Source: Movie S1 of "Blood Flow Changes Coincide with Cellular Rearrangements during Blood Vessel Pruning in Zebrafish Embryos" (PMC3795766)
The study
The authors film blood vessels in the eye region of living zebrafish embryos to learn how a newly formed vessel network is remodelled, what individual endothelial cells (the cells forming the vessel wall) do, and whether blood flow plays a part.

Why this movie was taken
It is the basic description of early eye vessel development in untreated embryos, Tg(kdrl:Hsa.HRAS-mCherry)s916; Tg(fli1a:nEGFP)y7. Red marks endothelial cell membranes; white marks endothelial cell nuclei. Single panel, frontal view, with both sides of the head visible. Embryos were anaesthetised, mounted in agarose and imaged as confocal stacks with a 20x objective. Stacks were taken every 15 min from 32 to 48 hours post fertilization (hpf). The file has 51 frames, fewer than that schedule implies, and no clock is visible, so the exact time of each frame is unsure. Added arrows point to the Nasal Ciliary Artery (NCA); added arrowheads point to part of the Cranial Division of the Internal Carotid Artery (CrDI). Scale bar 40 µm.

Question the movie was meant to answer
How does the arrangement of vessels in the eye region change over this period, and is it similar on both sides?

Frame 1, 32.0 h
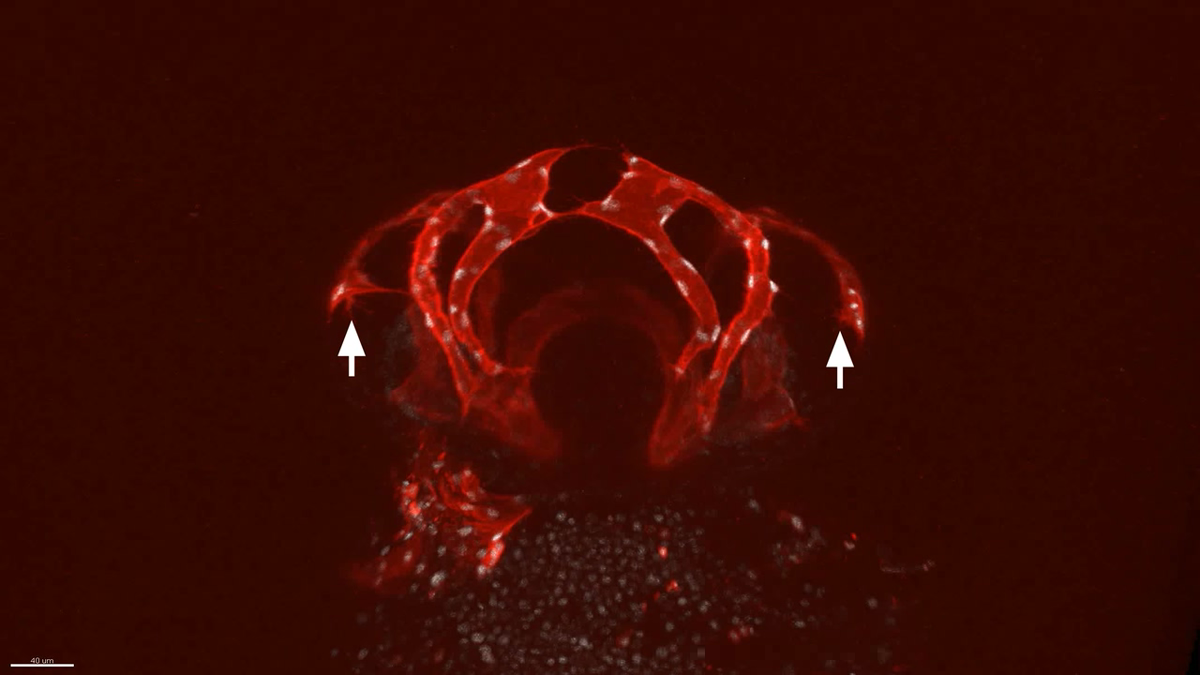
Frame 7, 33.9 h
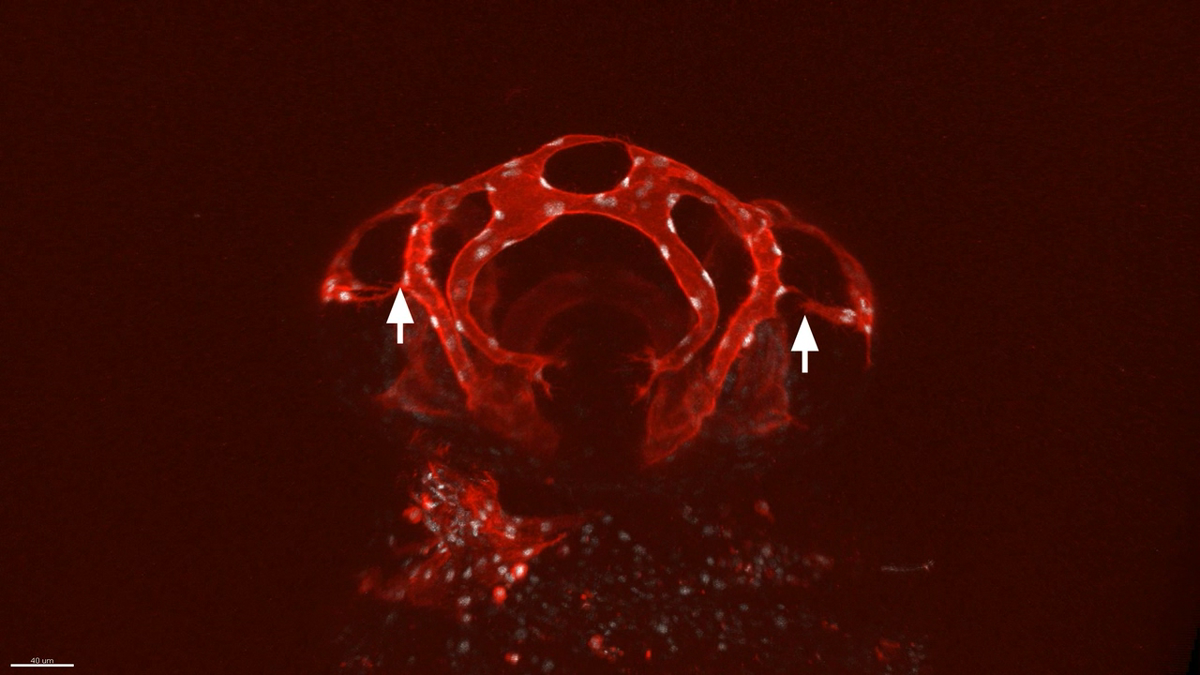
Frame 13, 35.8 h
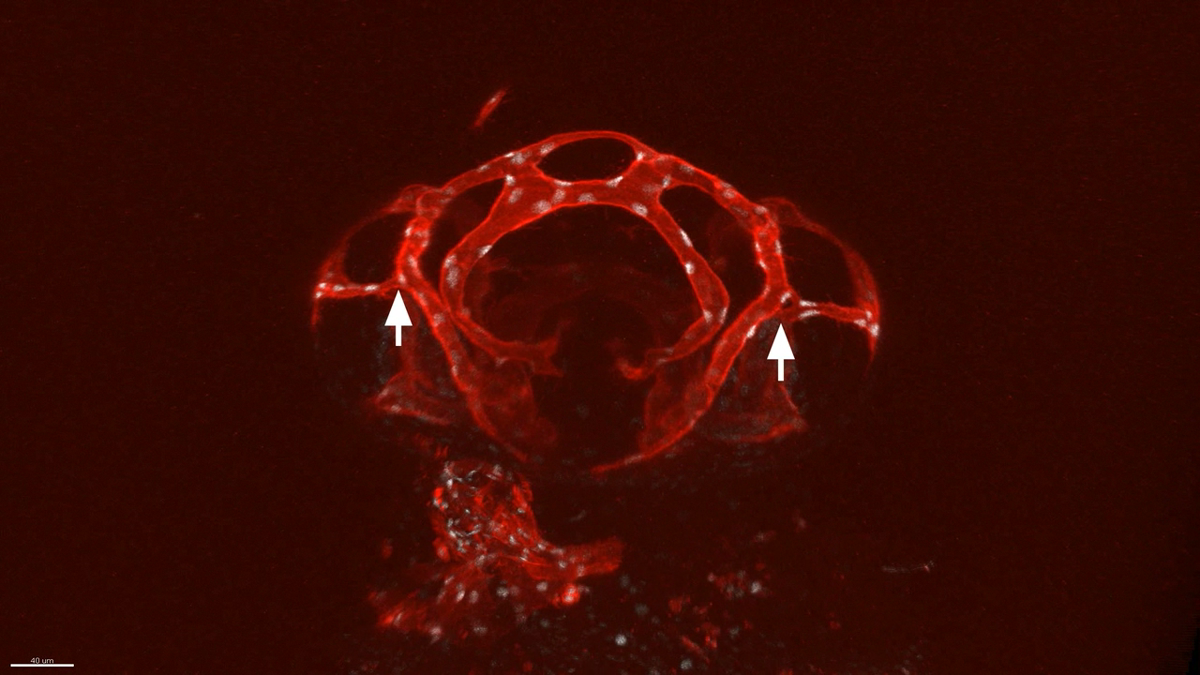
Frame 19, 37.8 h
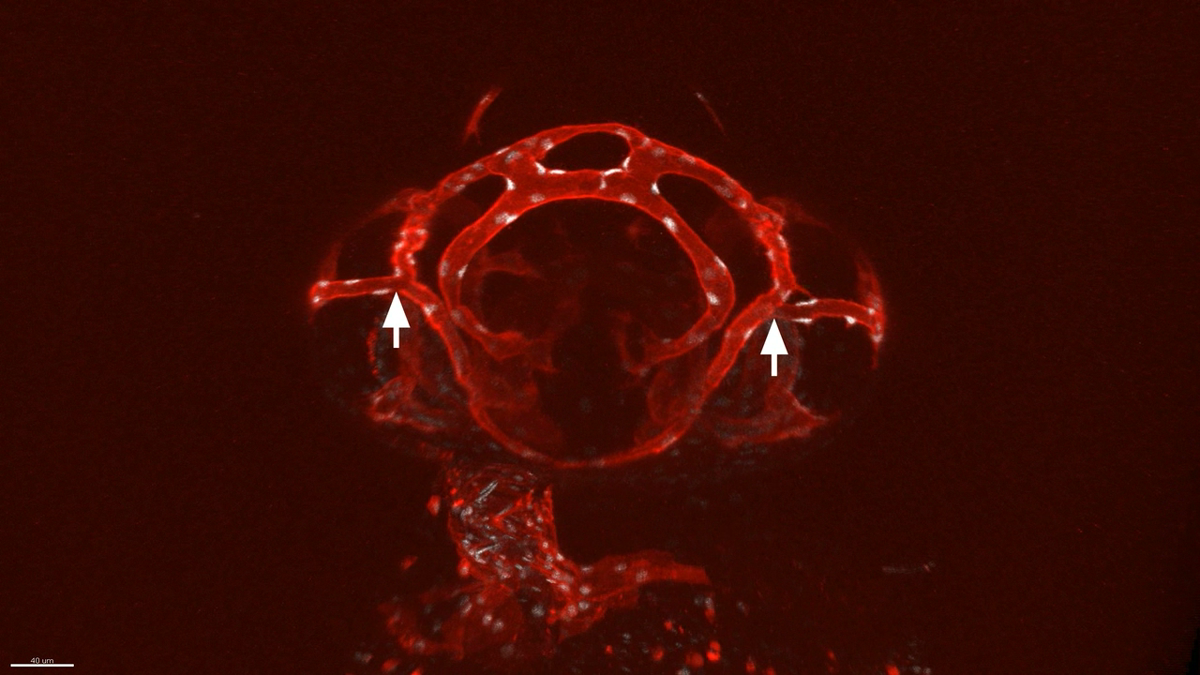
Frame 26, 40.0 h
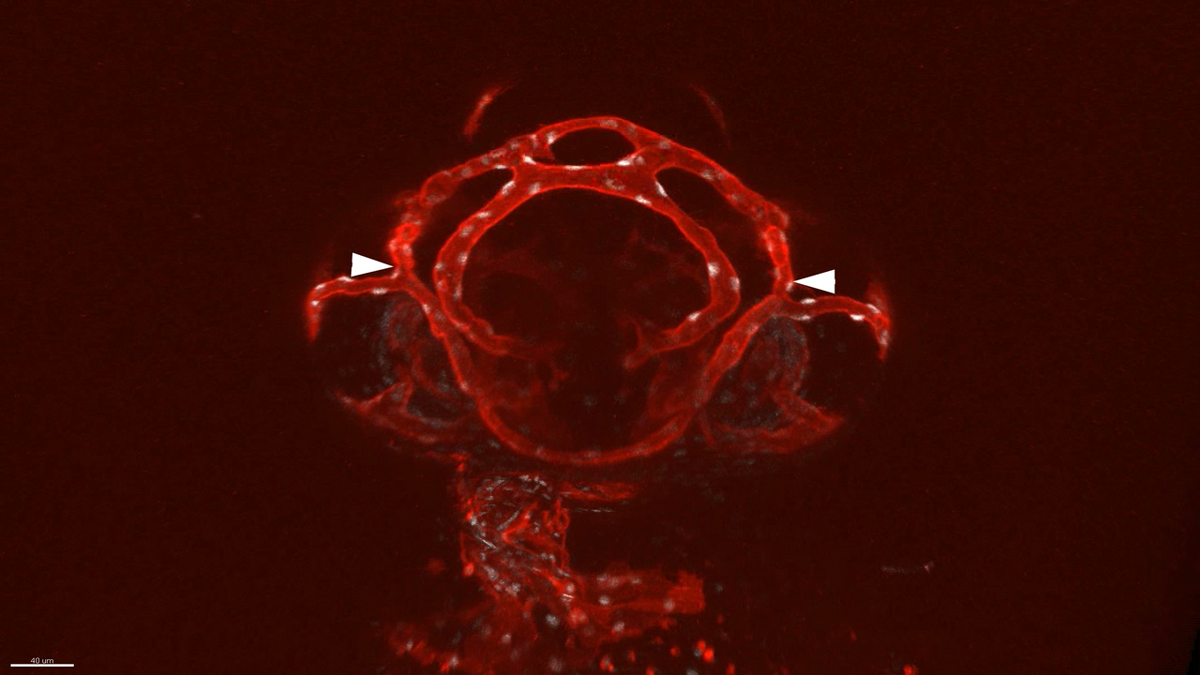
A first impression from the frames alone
The segment that will be pruned looks distinct hours before it narrows. From the first frames on both sides, the dorsal CrDI is brighter, corrugated and lined with closely spaced nuclei, while the inner vessels are broad and smooth. On the late side this precedes any continuous NCA link. The later fate of the segment may therefore be partly prepared by low tension, crowded cells or poor early perfusion, rather than created only when the NCA diverts flow. Curvature of the vessel in depth could also make it look bright and folded in projection.

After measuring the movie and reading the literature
No clear early mark of the doomed vessel
The eye vessel segment that will be removed looks brighter and fuller of nuclei hours beforehand on both sides of one embryo, but it is not narrower or more wrinkled than the surviving lower part where that could be measured, and flat images cannot tell whether the extra nuclei are real or due to viewing angle.

The upper (dorsal) part of the CrDI, an artery beside the zebrafish eye, is removed after a new vessel, the NCA, joins its side. The first reader proposed that it already looks different beforehand, so its fate may be partly prepared. The decisive test, a 3D count of nuclei per true length before the join, cannot be run: only flat projections are available.

In the one embryo filmed, the dorsal CrDI is brighter and has more nuclei per projected length than the ventral CrDI and the inner vessels on 2 of 2 sides in the first frames. It is not narrower than the ventral CrDI. It is not more wrinkled either, on the 1 side where ventral wall and pre-link period could both be measured: 0.64-0.96 dorsally, 0.89-1.42 ventrally. It is rougher than the inner vessels in frames 4-9, as the reader saw. The measure does respond to folding: left dorsal climbs to about 1.35 after NCA contact, right does not.

Viewing angle is my leading explanation, at about even odds. In S5, the dorsal CrDI is strongly oblique (1.65-1.76) and the ventral nearly upright (1.02). Correcting by 1.7 brings the earliest dorsal/ventral nuclear ratio to 0.70-1.24 over all thresholds. But S4 is less oblique, about 1.16, which would leave an excess; and in later frames the corrected ratio often reaches 1.3-3.2 at stricter thresholds, while the faintest threshold gives 0.55-1.07. Dorsal brightness on the right also grows after the link while ventral does not. So geometry is inferred, not shown, and a real regional difference remains open; dense dorsal junctions in S3 fit it, though the driver may be mosaic.

For predisposition the evidence is weak. S5 shows blood cells in the dorsal CrDI before any enter the NCA, against poor early perfusion. In S6, 1 ablation movie, a CrDI with several nuclei becomes a smooth, persistent tube, so such a look does not by itself doom the vessel. It cannot be used to compare dorsal with ventral, because most of the traced length is dorsal.

The source paper shows the bright segment in Fig 1B-C without comment and ties pruning to flow differences, leaving flow-independent mechanisms open. The nearest known result is low, variable flow before pruning in the brain. The look is partly real, its cause is undecided with geometry most likely, and the predisposition claim is not supported by this one embryo.

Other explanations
1) Real regional difference not tied to fate (multicellular wall, artery/vein junction, reporter level): about 30%. For: S3 dense dorsal junctions, residual nuclear excess, CrDI/PMBC junction forms at 21-22 hpf. Against: mosaic Gal4 driver possible; S4 by eye has about 3-4 nuclei over some 370 px dorsally and 2-3 over a shorter ventral stretch, so no obvious excess (cut off, post-link). 
2) Real predisposition to pruning (crowding or slack): about 12%. For: excess present before the right-side link, 1 of 1 side. Against: no extra roughness over ventral on that side and no narrowing before the link; in 1 of 1 ablation movie a CrDI with 6-7 nuclei becomes a smooth persistent tube. My earlier use of S6 as a dorsal-versus-ventral comparison (4:3, 3:3, 3:3) is withdrawn: the bracket in Fig 4C shows most of that trace is dorsal CrDI. Persistence without the NCA also does not exclude predisposition that acts only once flow is diverted. 
3) Poor early perfusion: about 3%. Against: 1 of 1 flow movie shows red cells in the dorsal CrDI before any in the NCA, stated in the paper. Not measured in the filmed embryo. 
4) Response to flow diversion: about 5% for the early look; it fits the later left folding, seen on 1 of 2 sides.

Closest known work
Nearest: PMC3419171 (opened, passages): zebrafish brain segments that will be pruned already have low and variable flow before narrowing. Same: a distinguishing feature before pruning. Different: it is flow; here it is brightness and projected nuclei, and another embryo shows the segment perfused. What would be left as new is only a real nuclear excess before NCA connection, which is unproven. 
PMC3795766 (source, opened): same movie; flow and cell rearrangement, early look not discussed. 
PMC4401640 (opened, passages): cells leave low-flow segments; higher density in high-shear remodelled retina, which does not favour crowding as a mark of doom. 
PMC4401649 (opened, passages): pruning by cell rearrangement in subintestinal veins. 
PMC4406013 (opened, passages) and PMC5405983 (opened, passages): CrDI anatomy and its PMBC junction; no pre-pruning appearance found in the passages read.

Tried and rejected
Fixed-threshold edges leaked into neighbours on the left ventral and inner traces; replaced by local half-maximum edges. Single nuclear threshold replaced by five. S6 upper/lower nuclear comparison withdrawn after re-reading Fig 4C. Poor perfusion rejected on S5. Display saturation: 1,276 and 1,442 red pixels at 250 or more in frames 1 and 10, arrows included; brightness is display scale only. Buckling search gave nothing relevant; two searches found no report of early crowding.

